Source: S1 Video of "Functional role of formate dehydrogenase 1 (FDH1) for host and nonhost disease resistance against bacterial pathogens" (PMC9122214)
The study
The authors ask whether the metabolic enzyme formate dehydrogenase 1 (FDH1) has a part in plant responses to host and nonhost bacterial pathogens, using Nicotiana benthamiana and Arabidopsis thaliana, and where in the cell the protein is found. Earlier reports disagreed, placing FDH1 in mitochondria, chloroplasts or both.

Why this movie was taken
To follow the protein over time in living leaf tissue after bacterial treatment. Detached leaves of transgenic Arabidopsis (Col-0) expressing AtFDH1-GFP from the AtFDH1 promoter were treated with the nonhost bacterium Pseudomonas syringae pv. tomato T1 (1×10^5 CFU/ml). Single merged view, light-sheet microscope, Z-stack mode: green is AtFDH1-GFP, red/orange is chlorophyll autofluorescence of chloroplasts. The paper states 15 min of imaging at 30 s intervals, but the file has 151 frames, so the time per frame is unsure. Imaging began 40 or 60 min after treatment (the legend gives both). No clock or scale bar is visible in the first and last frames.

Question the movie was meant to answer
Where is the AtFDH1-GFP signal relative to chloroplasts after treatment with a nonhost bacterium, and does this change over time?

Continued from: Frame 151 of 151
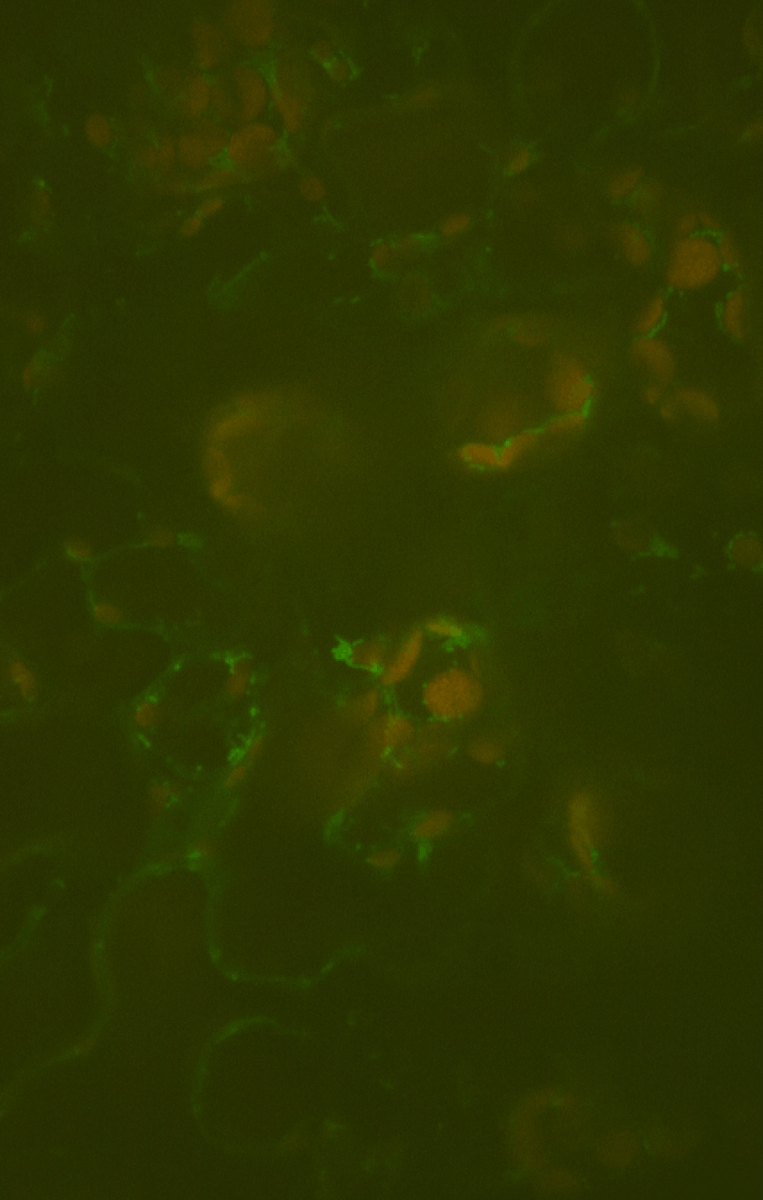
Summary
Arabidopsis mesophyll cells keep AtFDH1, which oxidises formate and makes NADH, mainly in dots, rods and threads that look like mitochondria. These bodies share thin cytoplasm around the vacuole with chloroplasts that largely hold their places. Frames are used as times: 151 frames span about 15 min if the stated duration is right, or 75 min at 30 s intervals.

In frames 1–30 the bodies exchanged positions around chloroplasts, and one rim peeled into a patch. In the ring-shaped cell, threads framed the vacuole at frames 10–13, and a mesh between chloroplasts formed by 42 and dispersed by 51. Threads lay over part of its round chloroplast until about frame 50, cleared by 61, returned by 92 and had mostly left again by 107. In the upper-right cell, a bridge grew from a patch (94–107), became a straight rod (116) and was later remade. The cell above the ring lost and rebuilt its edge contact, ending with a sharp line. One small chloroplast moved about two diameters (85–121) and kept FDH1-GFP bodies around it. Long runs of this kind of organelle need actin, but wiggling beside chloroplasts does not (PMC7935954); both may act here, and movement through depth contributes to some changes.

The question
The movie answers partly. AtFDH1-GFP lies mostly outside chloroplasts, in mobile bodies that touch, line or cross their surfaces; frames 1, 42 and 116 show this best. About a fifth to a quarter of the GFP-bright area lies on or right beside chloroplasts. This is nearly twice what displaced copies of the pattern give, and that ratio does not rise consistently through the movie. Between threads, the green signal inside chloroplasts does not rise relative to chlorophyll. In frames 51–61 and 101–111 threads leave a chloroplast face, which argues against import there.

Total FDH1-GFP signal in the bodies falls by about a quarter, through bleaching or bodies leaving view, so local losses are not all redistribution. A small or dim chloroplast pool cannot be excluded, and blurred overlap near frame 150 was ambiguous. Mitochondrial identity rests on form and motion. Imaging began 40 to 60 min after treatment, with no untreated leaf shown, so an earlier move or a bacterial effect cannot be judged. Light alone widens mitochondria-chloroplast proximity in Arabidopsis mesophyll (PMC9802074), so the control needs the same illumination.

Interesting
1. A cluster beside the ring-shaped cell stays in place while its shape changes, from a compact clump (frame 1) to a cup (140) and a star (150). It could be a mitochondrial docking site or a cytoplasmic trap. Persistence is clear; the cause is not. Photoactivating its mitochondria would show whether members turn over, and plasma-membrane, ER and actin markers could identify an anchor.

2. Bodies reuse the same routes, across the upper-right gap (94–131) and along the inner chloroplast edges above the ring (74–151). Lasting cytoplasmic lanes could explain this; I am moderately confident. Image actin with a mitochondrial dye, then apply latrunculin B: long runs should stop, while wiggling at chloroplasts should continue.

3. A small chloroplast near the upper-right cell travels about two diameters while FDH1-GFP bodies gather on both sides and then coat it (frames 85–121), leaving a trailing file behind. The bodies may be tethered to it, or the same stream of cytoplasm may carry both; the movement is clear, the cause is not. Pulling such a chloroplast with optical tweezers would test for a tether. By contrast, the ring cell's round chloroplast appears to widen by about half in area by frame 82, but its elongated neighbour brightens too, so a change in depth or focus is likelier than a light response.

